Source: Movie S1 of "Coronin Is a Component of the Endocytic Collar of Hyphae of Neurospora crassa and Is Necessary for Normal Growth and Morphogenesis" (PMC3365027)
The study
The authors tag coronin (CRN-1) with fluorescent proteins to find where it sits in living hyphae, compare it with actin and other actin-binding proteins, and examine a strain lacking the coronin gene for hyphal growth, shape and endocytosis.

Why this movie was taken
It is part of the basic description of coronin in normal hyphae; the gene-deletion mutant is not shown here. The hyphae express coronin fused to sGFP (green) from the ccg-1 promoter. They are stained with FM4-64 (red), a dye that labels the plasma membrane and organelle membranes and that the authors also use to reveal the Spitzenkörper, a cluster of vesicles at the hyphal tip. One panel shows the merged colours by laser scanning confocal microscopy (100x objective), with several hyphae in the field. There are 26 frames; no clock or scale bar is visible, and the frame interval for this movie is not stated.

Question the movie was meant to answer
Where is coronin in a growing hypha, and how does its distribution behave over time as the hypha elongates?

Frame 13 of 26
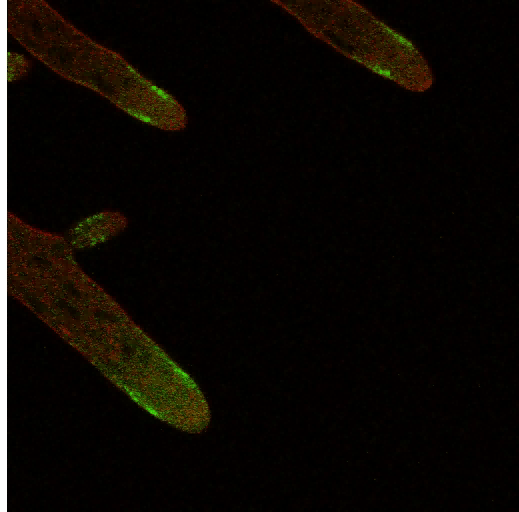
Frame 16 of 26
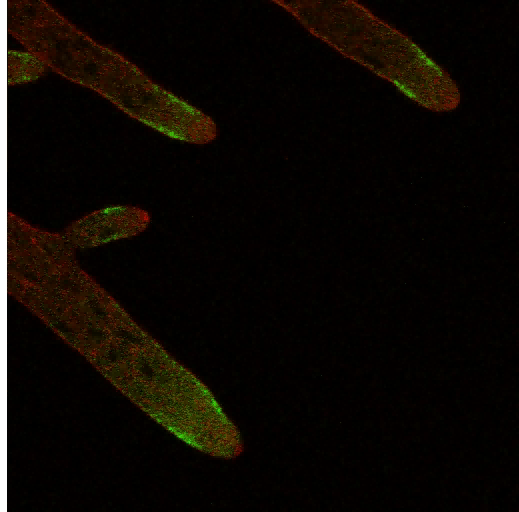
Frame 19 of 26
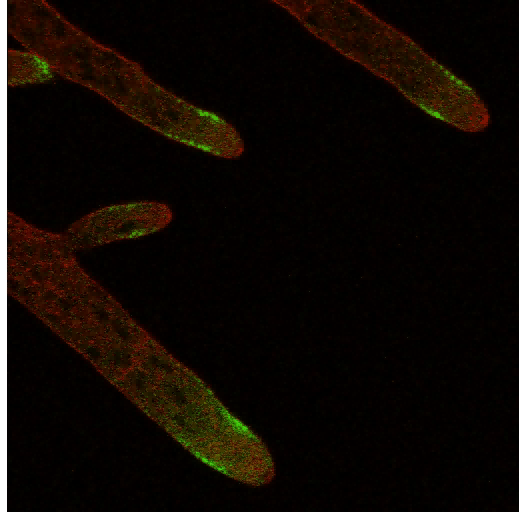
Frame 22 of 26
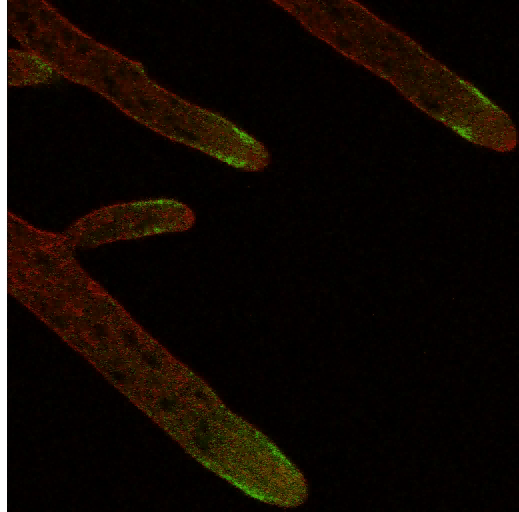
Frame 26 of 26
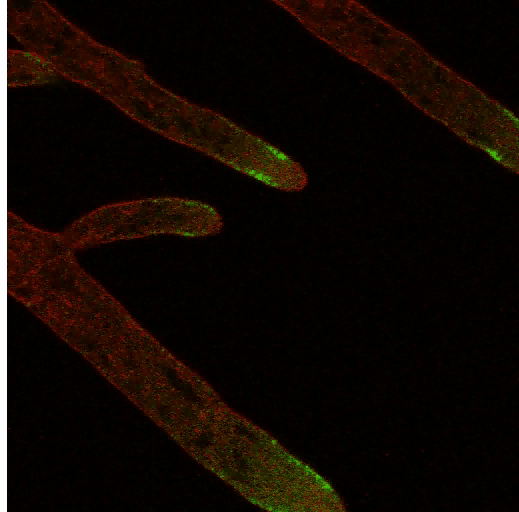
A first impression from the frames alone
A tip that slows at a neighbour loses its CRN-1-free dome and forms a transient CRN-1 crescent facing that neighbour. Frames: CRN-1 sits on the flanks at frame 16, fills the front as a bright crescent at frames 18-20, then scatters and fades while the outline stops advancing. The other tips keep their collars, so this is not a field-wide focus change. Knowledge: fungal actin patches usually stay subapical during fast growth, and actin gathers at contact sites during Neurospora cell fusion. Inference: CRN-1 exclusion from the dome may need ongoing apical secretion, or the crescent may be a contact or attempted-fusion response. A tip crossing at another depth remains a serious alternative.

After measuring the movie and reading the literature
Coronin crescent where one tip meets another hypha
One fungal tip that runs into a neighbouring hypha briefly shows a bright coronin band across its front that then fades, but this single optical slice cannot tell a tip tilting out of focus from coronin moving into a stalled tip, which the paper already describes elsewhere.

What decides between the two leading explanations, a z-stack, does not exist, and a check for the tip continuing beyond its neighbour came out negative. The finding rests on one contact in one tip.

Coronin marks the actin patches where a Neurospora hypha takes membrane back in. In a fast-growing tip these patches form a ring a few micrometres behind a clear apex. The first reader noticed a tip that enters from the left, meets the side of another hypha, and appears to break that rule.

The event is real in the pixels. Coronin lies on both flanks in frames 15-16. In frame 17 its peak jumps forward, and by frames 18-19 it fills the front as a deep band. From frame 22 it scatters; the bright area falls from 416 pixels to 13 at frame 24, then returns slightly. Three of three measurable free tips keep their rings at frames 17-18. A red step at frame 18 affects the whole field, but green has none.

Cause is untested. The movie is one thin optical slice. By frames 22-25 the front edge had blurred to 11-13 pixels, against 2-6 for free tips, a dim skirt had crept beyond the outline, and green had fallen by about half from its peak while red stayed. A tip sliding above or below its neighbour could do this: the slice first cuts the ring end-on, then only the patch-poor tube behind. A new branch rising into focus also begins as a cluster of coronin. But three measurements oppose it: the edge was not blurrier when the crescent formed, being sharp at frame 17; the skirt stopped growing after frame 23; and no green travelled across the neighbour. I give it 0.45, a narrow lead.

Nearly level, at 0.42, is a biological account. In Movie S2 a free tip slows, loses its Spitzenkoerper stain, and coronin floods the dome, then recovers; the paper reports this, though not for this tip. Hyphae lose the Spitzenkoerper after hitting walls, and fimbrin patches cap slow tips and ring fast ones. Yet the S2 crescent is thin and keeps its coronin, unlike the thick, fading band here, and S2 as a whole shows only a weak link between speed and coronin at the cap. Fusion has no supporting sign.

Either way little is new: an artefact, or a known relocation with contact as a possible trigger. None of the four other movies sampled shows a contact.

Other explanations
1. Real relocation of the coronin collar into a stalled tip after Spitzenkoerper loss, here perhaps triggered by contact (about 0.42, nearly level). For: timing at contact; the front edge is sharp at onset (4 px, frame 17). In S2 (1 event) the tip slows from about 6.7 to about 2-3 px per frame, apical red falls 48 -> 13, cap green rises 14 -> 45 and integrated green rises about 1.3x, close to the 1.37x rise here. Against: S2 shows a thin sharp rim and no marked green loss; here the rim is thick and green drops 47%. Across all of S2, cap green correlates only weakly with speed (-0.19) and with apical red (-0.29). No Spitzenkoerper was resolved in this tip beforehand, so its loss is untested. A stalled tip could also lose patches later.
2. Attempted cell fusion (about 0.05). For: contact with a sister hypha. Against: no green rise on the neighbour's side, no visible opening, a red boundary still present at frame 26. No cytoplasmic-mixing test exists.
3. Field-wide refocus, gain or bleaching (about 0.05). A red step at frame 18 is real, but green changes from frame 17, green background is flat and 3 of 3 measured free tips keep their collars.
4. Overlap or compression blocks (about 0.03). Blocks are visible but cannot produce a coherent band over five frames.

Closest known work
PMC3365027 (opened; source; nearest): same protein, same move of patches into the dome on Spitzenkoerper loss. Differs: no neighbour contact, no fading. What is left as new is only the contact as a possible trigger and the later fading, in 1 tip, both untested.
PMC12387980 (opened, passages): fimbrin patches form an apical cap in slow tips and a collar once elongation is fast and a Spitzenkoerper appears, including branches and regrowth after injury; essentially the proposed secretion/growth link, though its authors say causality is not shown. Differs: fimbrin, cap-to-collar direction, no contact arrest.
PMC6613077 (opened, passages): Neurospora hyphae hitting walls near head-on lose the Spitzenkoerper about 70 s after contact; links contact to Spk loss. Differs: inert wall, no coronin or patches; it says actin's role is not established and that actin is absent from invasive tips, which speaks against a general contact-actin response.
PMC4371639 (not opened; abstract): Candida Spk shifts toward the contact point.
PMC13075794, PMC12561907 (not opened; abstracts): Neurospora fusion-site proteins, not coronin. No openly licensed paper on coronin at hyphal contacts appeared in the searches.

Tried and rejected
Excess signal of a crossing tip inside the neighbour's footprint: green flat (counts against crossing); red rises there but also across the field, so uninformative. Edge blur at crescent onset: not increased (counts against depth as cause of the crescent). Tip tracking in fixed boxes fails for the upper-left tip in frames 8-16 and when tips leave the box; those values were not used. Lower-lane front estimate fails after frame 19. Whole-movie correlations in S2 are weak, so only the single S2 episode is relied on. Green saturation, repeated frames, field-wide green changes: not seen (the '254-255' pixels in a check are the white border). Not possible here: z-stack, cytoplasmic-mixing assay, frame interval, inert-barrier control.

